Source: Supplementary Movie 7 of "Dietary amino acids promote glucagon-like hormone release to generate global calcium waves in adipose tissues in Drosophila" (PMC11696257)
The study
The authors film calcium in the fat body, the fly equivalent of liver and adipose tissue, in larvae and adults. They test what adipokinetic hormone (AKH, a functional homolog of glucagon) and gap junctions do in it.

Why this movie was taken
It tests the role of gap junctions in adult tissue outside the animal. The dorsal abdominal shell with its attached fat body was dissected, placed fat side up in Schneider's medium and exposed to AKH; whether AKH is present from the first frame is not stated. Fat body cells express the calcium sensor GCaMP5G (Lpp>GCaMP5G). Left panel: Luc-i, presumably a luciferase RNAi control. Right panel: Inx2-i, RNAi against the gap junction protein Inx2. Intensity is colour-coded on a linear scale, from dark blue/purple (low) to orange/yellow (high calcium). The clock appears to be min:s, 00:00 to 27:20, about 5 s per frame. The scale bar has no printed value; it is 200 µm in the matching figure.

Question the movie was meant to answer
How is calcium activity arranged in space and time in cultured adult fat body, and does it differ when Inx2 is knocked down?

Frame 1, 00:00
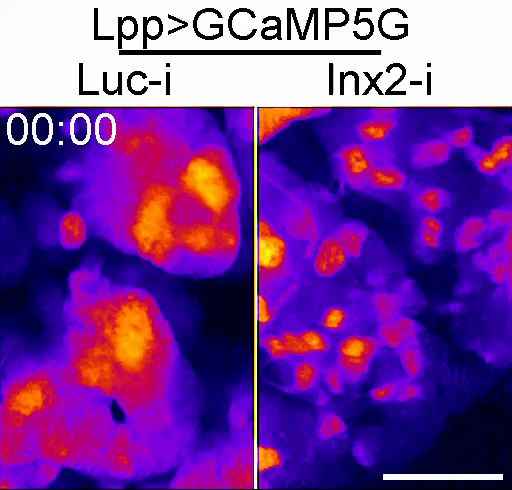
The adult fat body is the fly's combined liver and adipose tissue: sheets and lobes of large, lipid-filled cells under the abdominal wall. In other work, AKH binds its G-protein-coupled receptor on these cells, raises calcium through store release and store-operated entry, and promotes fat and glycogen mobilisation. Innexin channels, including those built with Inx2, join neighbouring cytoplasms and could pass calcium or IP3, so a signal begun in one cell might recruit others. Knocking down Inx2 tests whether the cells then act separately, even though hormone in the medium can reach all of them.

At the start, calcium is already uneven in both tissues. In the control, high calcium forms broad patches, roughly 60 to 120 µm long, that grade into intermediate levels across the lobes, as expected if several coupled cells share a signal. One detached-looking cell, about 40 by 60 µm, is also moderately active. In the Inx2 knockdown, elevated calcium sits mostly in small, sharply bounded spots of about one cell or a short cluster, among quiet neighbours. These cells can therefore still raise calcium. Poor coupling could explain the mosaic, but uneven sensor expression, tissue thickness or dissection damage could too; one frame cannot show whether any signal travels.

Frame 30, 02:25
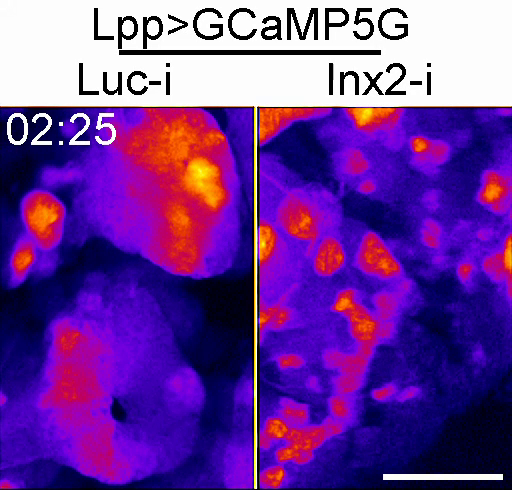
Calcium activity in the control fat body spreads over many cell widths. In the lower lobe, the active zone broadens, then its peak shifts about 95 µm toward the opposite side by 01:15, roughly 1.3 µm/s, while the cells it leaves go quiet; by 02:25 a moderately active strip remains along that side. This fits a slow intercellular wave, probably regenerated by store release in each cell as IP3 or calcium passes through gap junctions. The upper lobe instead keeps a persistent hotspot while activity around it rearranges. The detached-looking cell belongs to a dim group: it fades, a larger neighbour lights up from about 01:30, then another farther out.

In the Inx2 knockdown, single cells and small clusters switch on and off at scattered sites, while a few stay active. Fixed differences in sensor level or damage therefore cannot alone explain the mosaic. One small patch shifts about 55 µm through neighbours to the tissue edge between 00:10 and 01:00, and by 02:25 a chain of adjacent cells is elevated along that edge, so coordination may not be abolished; residual Inx2, other innexins or a shared stimulus could explain it.

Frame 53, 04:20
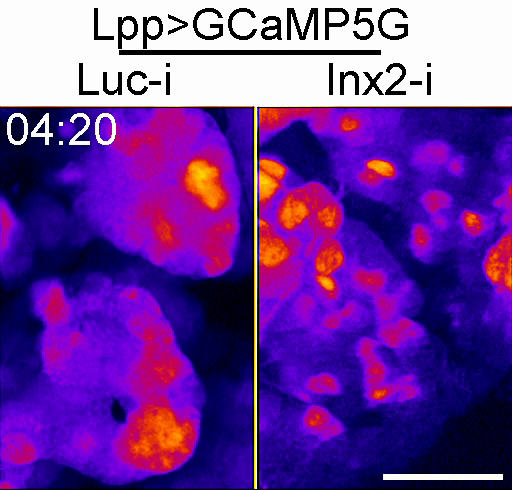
Calcium in the control fat body re-forms into new travelling zones. In the lower lobe, activity moves from the residual strip around the end of the lobe while a second focus arises from about 02:40 in a bulge on the opposite side; by 03:40 they join into an arc. The shared zone then peaks strongly, and by 04:20 activity runs along most of that margin. Coupled cells probably recruit one another from more than one initiation site. The detached-looking group completes its outward passage: the large cell fades, its outer neighbour peaks, and an outermost cell follows at about 03:40, while a small cell on the large cell's other side peaks near 03:05. The upper lobe dims around its fixed hotspot, whose constancy could reflect injury or sustained release.

In the Inx2 knockdown, the edge chain brightens into one elevated patch nearly 200 µm long by 03:00, then breaks into separately flickering cells. Local recruitment seems to survive, perhaps through residual coupling, but no wave crosses the sheet. Calcium release itself remains vigorous, so the deficit looks like one of spread.

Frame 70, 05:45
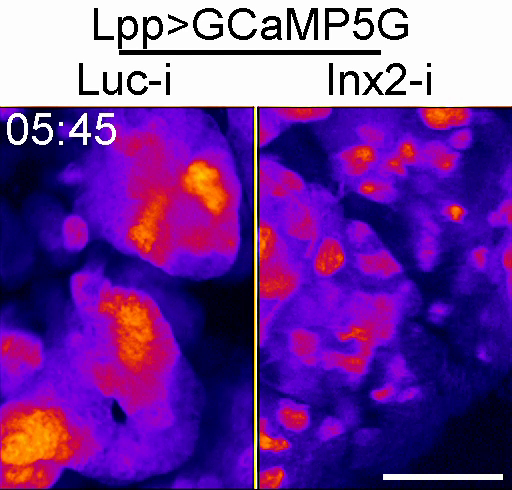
The control fat body hands activity along the lower lobe while other sites ignite. Its bulge is quieted from the outer end inward by 05:30, while small foci about 175 µm along the margin strengthen and merge, peaking from about 05:15. Because those foci begin before the bulge fades, and the cells between were already elevated, this is a relay with local amplification, not one peak sliding along; recovery of spent cells probably sets the trailing edge. Meanwhile a small patch in the adjacent tissue grows to over 100 µm across, and a second focus builds beside the upper lobe's fixed hotspot, so several sites can start activity independently.

In the Inx2 knockdown, a chain of adjacent cells running from a rounded structure into the interior is elevated together around 04:50-05:00, an active stretch about 240 µm long, while separate cells peak elsewhere; most then fade as others activate. Several large, long-active cells also switch off by 05:45, making fixed damage less likely for them. A weak patch spanning several cells persists centrally, consistent with residual coupling or shared hormone drive, but still not with a tissue-wide wave.

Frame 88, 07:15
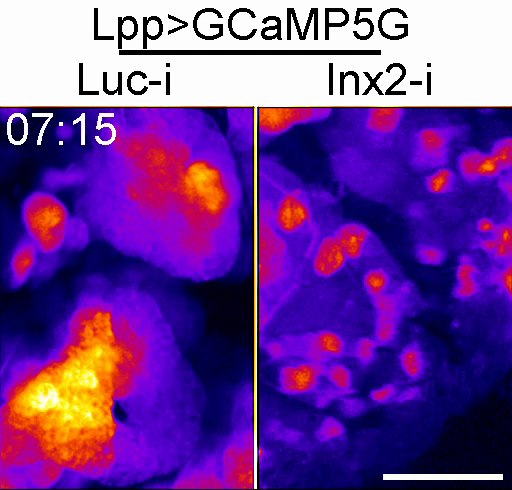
Two travelling calcium zones in the control fat body meet and fuse. The lower lobe's marginal focus shifts about 90 µm inward over roughly 75 s, its outer cells quieting behind it, while the zone in the adjoining tissue, already strong by 06:05, moves about 85 µm toward it at near 1 µm/s. The gap narrows by 06:45 and closes by 07:00. By 07:15 they form one zone over 200 µm long, at this interval's highest calcium. The adjoining tissue began rising nearly two minutes before the lobe's facing flank, so each side reached the junction under its own drive; coupled cells there may then receive messenger from both, though overlapping tissue layers could add to the signal. The upper lobe's second focus fades by about 06:30. In the detached-looking group the inner cell peaks first at 06:20, then the large cell and its outer neighbour rise together near 07:00.

In the Inx2 knockdown, a few edge cells peak around 06:15-06:30 within an elevated strip about 150 µm long, then mostly fade by 07:15. The weak central patch clears, leaving a quiet interior that the active edge cells fail to recruit. Local coordination persists, but spread remains short.

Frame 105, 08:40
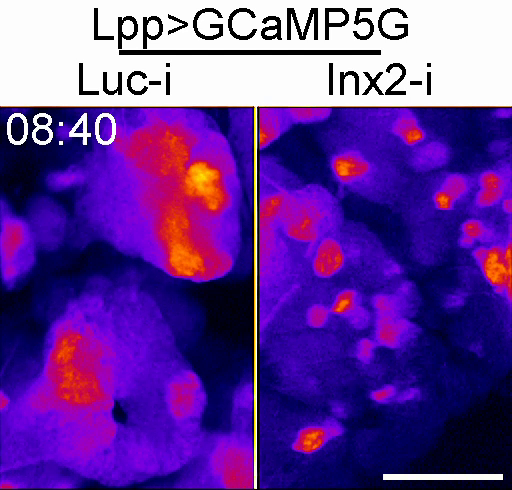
Coupled cells in the control fat body now end one wave together as another begins. The fused zone peaks near 07:40, then shrinks from its margins into a core by 08:10, and a moderate patch about 90-130 µm long remains by 08:40. With this, activity that arose on the opposite margin near 03:20 has passed up that flank, round the apex and down to the cleft, about 340 µm at an average 1.3 µm/s. Neither front visibly emerges beyond the merger, as expected if each meets recently active, refractory cells, though falling messenger supply would look similar. Meanwhile the upper lobe's rounded tip ignites around 07:45 and strengthens by 08:10; activity then extends about 80 µm inward, joining the elevated upper region beside the fixed hotspot. A new focus appears on the lower lobe's opposite margin by 08:25. In the detached-looking group, a small cell on the large cell's far side peaks at 08:00, half a minute after it, so spread is not purely outward.

In the Inx2 knockdown, three or four edge cells peak around 07:45–08:00, while the lower cells fade individually. Cells inside the formerly quiet interior activate by 08:40, so that region was responsive, yet activity stays local.

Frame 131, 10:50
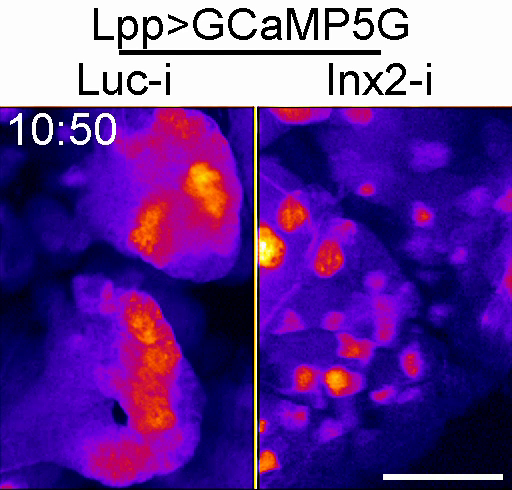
The control fat body recruits a new multicellular wave around its lower lobe. The marginal focus strengthens and activity wraps round the lobe's end by 09:25, faster than the later spread, probably because those cells were already partly elevated. Activity then climbs about 120 µm along the lobe by 10:30 (near 2 µm/s), while outer-margin cells quiet and the active band shifts inward, consistent with regeneration ahead and recovery behind. The previous wave's remnant drifts along the opposite flank toward a small corner of the lobe and fades by about 10:05. The upper lobe's tip wave likewise moves inward past the fixed hotspot and leaves the tip quiet by 10:50.

The Inx2-knockdown cells show a clear sequence: peak calcium passes through neighbouring interior cells for roughly 120 µm between 08:40 and 09:45, then separate cells flicker. Another cell pair hands activity over by 10:05. Residual coupling would produce this; so could chance, since every cell here fires again within minutes and neighbours will often follow one another. The wave-like spread of the control is still missing.

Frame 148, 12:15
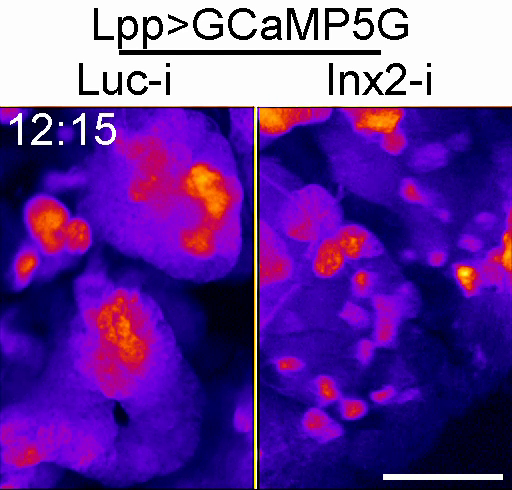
The control fat body pulls one wave back while a fresh round of activity runs through the small detached-looking group. There the cell nearest the upper lobe begins to rise by 11:05; the large cell and the outermost visible one, about 100 µm away, follow almost together from 11:40–11:50, and all three are high at 12:15. Messenger relayed between coupled cells could give this order. But the inner cell now leads the large one by about 35 s, where it led by about 80 s a round earlier, so it may simply keep its own, slower rhythm. The lower lobe quiets from its end and outer margin, leaving a focus shifted about 60 µm inward, while adjoining tissue re-ignites from about 12:00. In the upper lobe, the second focus fades by 11:30 as another grows just below the fixed hotspot, possibly by a relay through the elevated cells between.

In the Inx2 knockdown, adjacent interior cells take turns over about 110 µm, each fading as the next activates, while one cell beside them stays active. Elsewhere, separate edge cells ignite strongly without recruiting the sheet, so release remains strong and spread short.

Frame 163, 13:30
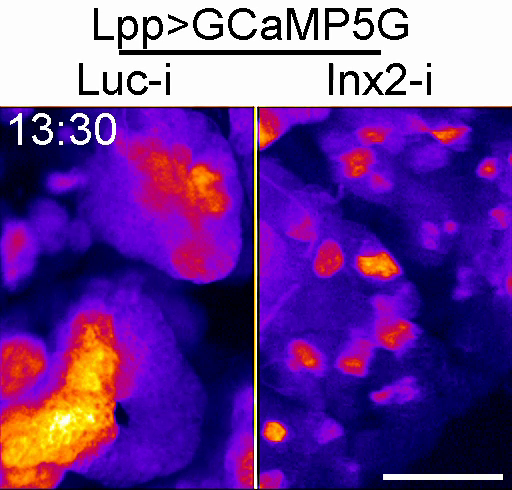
Two calcium zones in the control fat body meet and fuse again, about six minutes after the earlier merger, showing that these cells recover and can be reused. The adjoining tissue strengthens from 12:30, while the lower lobe's focus extends toward it and its opposite flank quiets. The gap closes between 13:05 and 13:20, leaving one zone roughly 300 µm long by 13:30. Its peak lies at the adjoining tissue's side of the junction, already strong before contact, so local release probably drives it. The adjoining tissue now rises only about 35 s before the lobe's facing flank, against nearly two minutes last time, so the two sides do not keep a fixed order. A neighbouring lobe also rises. The detached-looking group quiets in its order of activation, inner cell, large cell, outermost.

In the Inx2 knockdown, one active cell hands over to its neighbour about 50 µm away, and an interior patch forms, then breaks into separate cells. A vigorous edge cluster fades by 13:30 without recruiting the sheet. Short-range coordination persists, but spread still fails.

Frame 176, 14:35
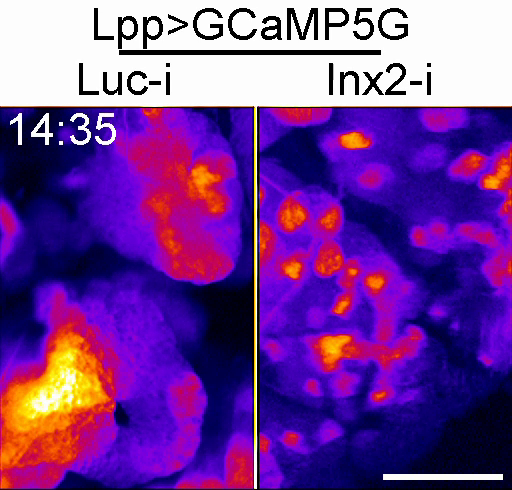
The control fat body holds its fused calcium zone while fresh waves build elsewhere. The zone's peak shifts about 50-70 µm from the adjoining tissue toward the cleft by 14:05, and its rear margin weakens, presumably as spent cells recover. Messenger crossing the junction would do this, as would slightly later local firing in the lobe. In the upper lobe, the rounded tip strengthens by 14:00 and activity extends inward along one flank, forming an almost continuous band beside the fixed hotspot. From about 14:15, cells re-ignite along the lower lobe's opposite margin.

In the Inx2 knockdown, many separate cells switch on between 14:00 and 14:20, some over 200 µm apart with quiet cells between. The tissue holds still meanwhile, so these are real calcium rises, and relay at roughly 2 µm/s could not link them. A shared stimulus is possible, but cells that each fire every few minutes will sometimes coincide, and no more start within any 20 s here than chance would give. Two neighbouring cells also join into one patch, continuous with a weaker chain by 14:35. Local coupling may remain, but synchrony alone does not prove it.

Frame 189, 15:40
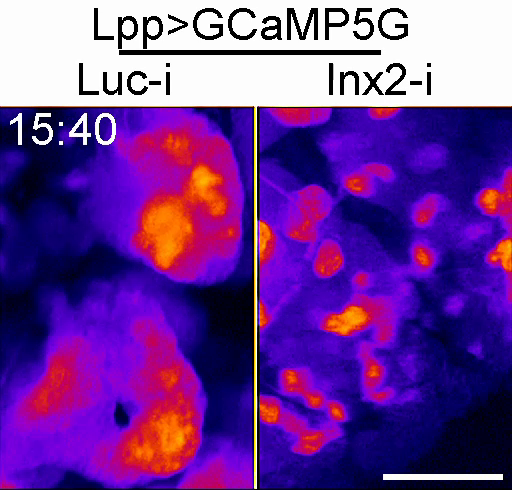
The control fat body lets its fused calcium zone collapse while a wave that began on the lower lobe's opposite margin takes over. From 15:10 the fused zone draws in from the adjoining tissue to a core, which is only moderately active by 15:40, consistent with stores and receptors recovering. The marginal wave grows both ways: its peak shifts toward the lobe's end while its other front climbs about 100 µm in 65 s, near 1.6 µm/s. Quieter cells separated the two zones at first, so a separate initiation site seems likelier than direct spread. In the upper lobe, the tip quiets as activity consolidates into a focus over 100 µm long below the fixed hotspot.

In the Inx2 knockdown, the cells that rose together at 14:00–14:15 fade at different times, as expected if a shared trigger meets independently recovering cells. Neighbours about 60 µm apart hand activity over in two places, and a short edge chain forms, again without spreading through the sheet.

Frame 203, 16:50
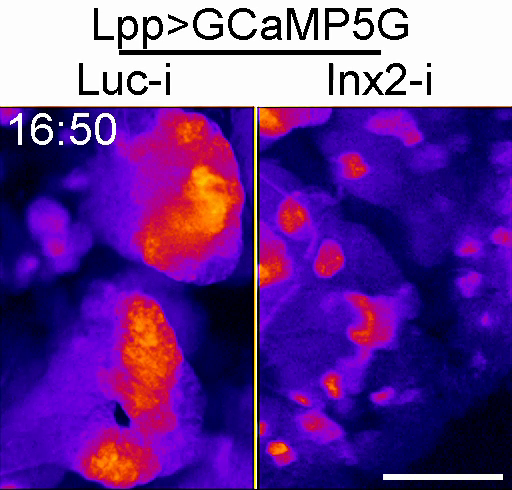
The control fat body carries the lower-lobe wave both ways until it splits, leaving quieter cells in its wake. From 15:50 to 16:15 cells along the flank, already moderately active, fill in to a continuous high-calcium strip. By 16:50 one zone about 200 µm long reaches the lobe's apex while another sits at its end, with the outer margin where the wave peaked now subsided. Recovery of spent cells would explain this separation. The fused zone's remnant disappears by 16:15. In the upper lobe, the lower focus joins the fixed hotspot by 16:15, then fades as the peak shifts toward it, so the hotspot seems to take part in waves, weakening the injury explanation. The detached-looking group rises again from 16:40, the large cell and its neighbour slightly ahead of the outermost.

In the Inx2 knockdown, many cells quiet by 16:15. Central neighbours take turns within about 100 µm, and a cell pair is briefly co-active, but neither recruits the surrounding sheet.

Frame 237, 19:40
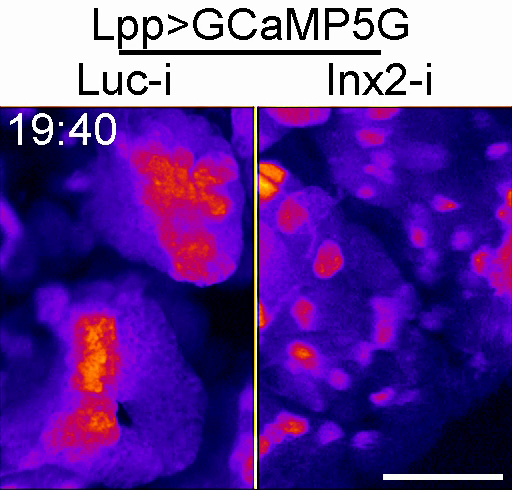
The control fat body carries its lower-lobe wave sideways instead of further along. From 16:50 the apical zone shifts about 85 µm inward as the flank quiets behind it. This is the route earlier waves took from apex to opposite flank, but it slows each time: peaks were about 115 s apart at first, 160 s next and 190 s now, near 0.5 µm/s. Slower store refilling or weaker stimulation in the ageing explant could cause this. The zone at the lobe's end fades by 18:15, then a new focus appears inward of it by 19:10 and joins the main zone by 19:40. In the detached-looking group, the large cell and its outer neighbour now lead and activity passes farther out, while the cell nearest the upper lobe lags slightly. Its lead has shrunk round by round and reversed, as expected of a cell with a longer period of its own. The upper lobe's "fixed" hotspot weakens and merges with activity spreading across the lobe, further weakening the injury explanation.

In the Inx2 knockdown, activity shifts from edge to interior cells between 18:15 and 19:10, but as separate cells that mostly fade by 19:40. Local relay or staggered independent firing would fit; the sheet is not recruited.

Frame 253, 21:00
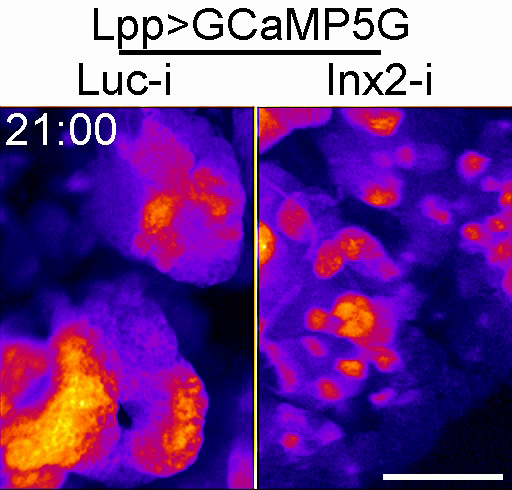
The control fat body fuses the lower-lobe zone with the adjoining tissue for a third time, then starts another wave on the far margin. This time the lobe leads: its flank and cleft rise by 19:45-19:50 and peak near 20:35, the junction follows by 20:20, and the adjoining cells fill in from about 20:30, extending the zone to about 250 µm by 21:00. At the first merger the adjoining tissue led by nearly two minutes. The order has reversed because the two regions repeat at different intervals, about 5:45-6:00 on the lobe's far margin and nearly eight minutes in the adjoining tissue, so the fusions look at least partly like two rhythms drifting into coincidence. Separately, cells on the opposite margin rise from 20:05 and form a strip roughly 150 µm long, with quieter cells between, so an independent initiation site is likely. Recovery of stores or receptors may set these rhythms. The upper lobe narrows to an inner focus beside the older hotspot.

In the Inx2 knockdown, interior cells light up in numbers from 20:35; one cell appears to recruit two neighbours over about 100 µm, and another cluster merges into a patch. Residual coupling or a shared stimulus would fit, but many adjacent cells stay quiet.

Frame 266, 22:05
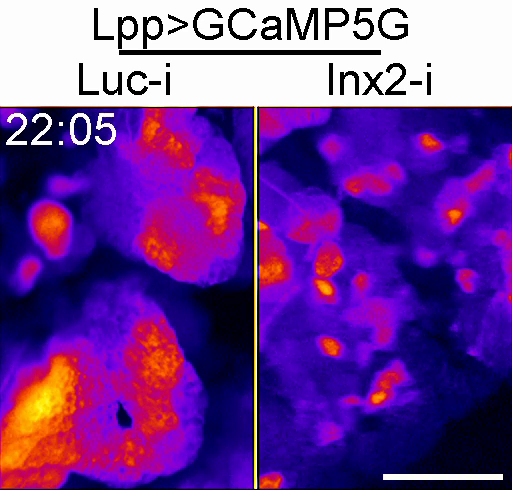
The control fat body drives its new marginal wave up the lower lobe while recently active cells recover behind it. From 21:10 to 21:45 the active zone extends about 100 µm toward the apex, near 2-3 µm/s; scattered weak foci fill in ahead, as expected if partly primed cells amplify messenger from neighbours. The outer margin has quieted by 22:05, and activity also reaches the lobe's end. The fused zone retreats from the lobe as its peak moves about 65 µm into the adjoining tissue, suggesting passage across the junction, or simply the later firing of the slower side. In the upper lobe, the inner focus moves about 70 µm and the far end, opposite the rounded tip, re-ignites. The large detached-looking cell strengthens ahead of the outermost, about five minutes after its previous rise, a shorter cycle than the lobe's.

In the Inx2 knockdown, a small central cell strengthens and merges with its active neighbour by 21:10, then both subside by 21:45. Single cells and short clusters ignite elsewhere, so local coordination persists without recruiting the sheet.

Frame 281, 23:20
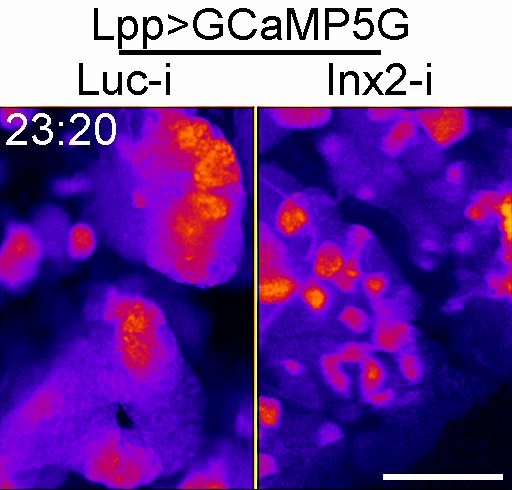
The control fat body ends its third fused wave while the lower lobe's wave moves into the apex. From 22:20 the adjoining tissue's zone shrinks to a core, leaving only a weak patch by 23:20. That tissue has peaked near 06:05, 13:45 and 21:25, a steady interval of about 7:40, against roughly six minutes at the apex, so recovery or stimulation differs between connected regions. The lobe's active zone shifts roughly 60 µm toward the apex as its flank quiets, near 0.8 µm/s and slower than its earlier ascent. In the detached-looking group, the large cell fades after its outer neighbour peaks, the outermost follows, and the inner cell now peaks about 55 s behind the large one, having once led it. Relay in two directions could look like this, but its steadily slipping phase fits an independent rhythm better. The upper lobe's inner focus fades, then cells from its far end past the hotspot fill in from 22:55 to form a strip about 200 µm long.

In the Inx2 knockdown, the bright lower pair fades before about ten interior cells rise between 22:40 and 23:20. They stay sharply separated by quieter tissue, so a shared stimulus or short relays could explain the cluster, but no continuous front forms.

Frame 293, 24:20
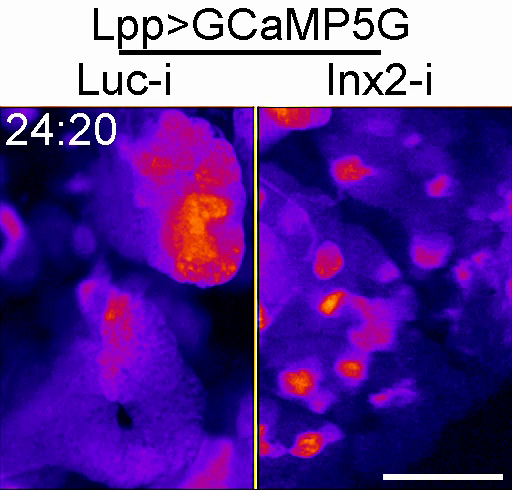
The control fat body passes its upper-lobe activity toward the lobe's rounded end, while most of the lower lobe recovers. Cells near that end, already moderately active at 23:20, reach high calcium by 23:50-24:20, and those at the opposite end of the strip subside. The peak shifts about 110 µm in a minute, near 2 µm/s, consistent with messenger passing into primed neighbours and recovery behind. The lower lobe's apical zone weakens and moves inward, a small apical protrusion lights late, and the zone at the lobe's end fades by 24:10. In the detached-looking group, the inner cell fades as activity persists farther out.

In the Inx2 knockdown, the interior cluster breaks up asynchronously. Near the lower edge, one cell hands over to another about 50 µm away within roughly 20 s, a control-like speed that suggests residual relay but does not prove it. Across the gap, cells up to about 200 µm apart ignite between 23:40 and 24:00 with quiet tissue between, better explained by separate initiation.

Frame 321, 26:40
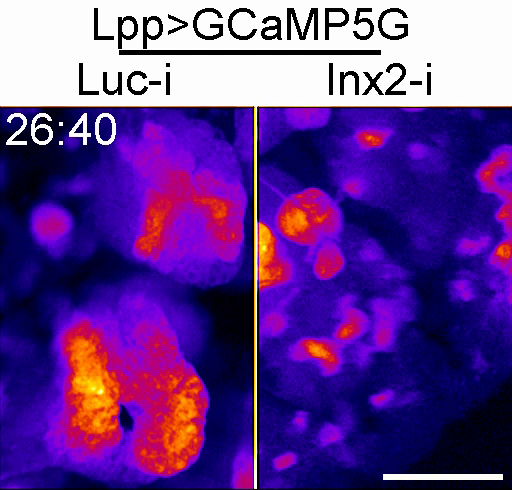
The control fat body restarts its lobe waves and routes them around recovering cells. The lower lobe's apical strip strengthens and widens from 24:45 to 25:55, then joins newly active cells beside the cleft in one zone about 220 µm long by 26:40. The adjoining tissue, which fused with this zone three times before, stays quiet, so cleft activity does not need it and does not recruit it at once. Meanwhile the opposite margin re-ignites near 25:55, just under six minutes after its previous rise, and spreads inward until moderate activity links both zones. This supports a recovery-limited rhythm. In the upper lobe, the rounded end quiets after 25:05 while activity moves from the flank inward and down both sides, leaving an arch around the spent cells, as expected of refractoriness. The large detached-looking cell rises again by 26:40.

In the Inx2 knockdown, activity enters one side of a rounded structure at 25:45, fills its roughly 100 µm width by 26:15, then peaks on the other side. Its halves have fired separately before, so it holds at least two cells, and either can go first; a short relay or two near-coincident cells would fit. Edge patches ignite too, but much interior tissue stays quiet.

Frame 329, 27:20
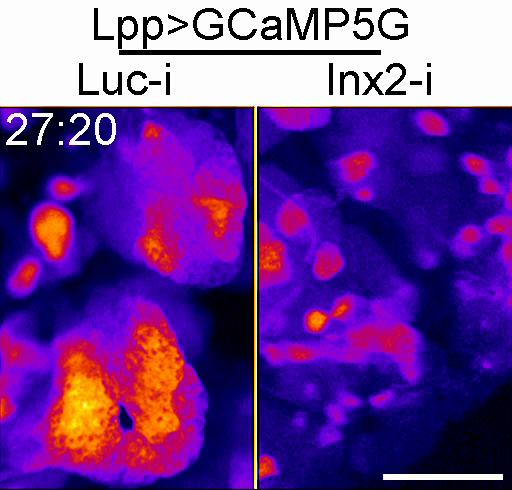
The control fat body carries its latest marginal wave up the lower lobe while cells behind it recover. From 26:40 to 27:20 high calcium climbs about 90 µm toward the apex, near 2 µm/s, through cells already moderately active, and the outer margin quiets. The zone across the cleft draws down from its upper end, and adjoining tissue begins to rise from about 27:00, nearly eight minutes after its last onset and again behind the lobe. In the detached-looking group, the large cell ignites by 26:55, then cells on both sides follow by 27:15. The upper lobe's arch loses its crown, leaving two flank foci, while its far end re-ignites.

In the Inx2 knockdown, the rounded structure and edge patches fade or fragment, but a ragged strip about 250 µm long becomes moderately elevated, partly over an edge patch that has been bright throughout, with two bright cells beside it. Residual coupling or near-coincident firing could produce this, as in the extended patches near 03:00 and 05:00. Over the whole movie, knockdown cells still release calcium but mostly locally, whereas control lobes repeatedly share waves, consistent with Inx2 supporting spread.

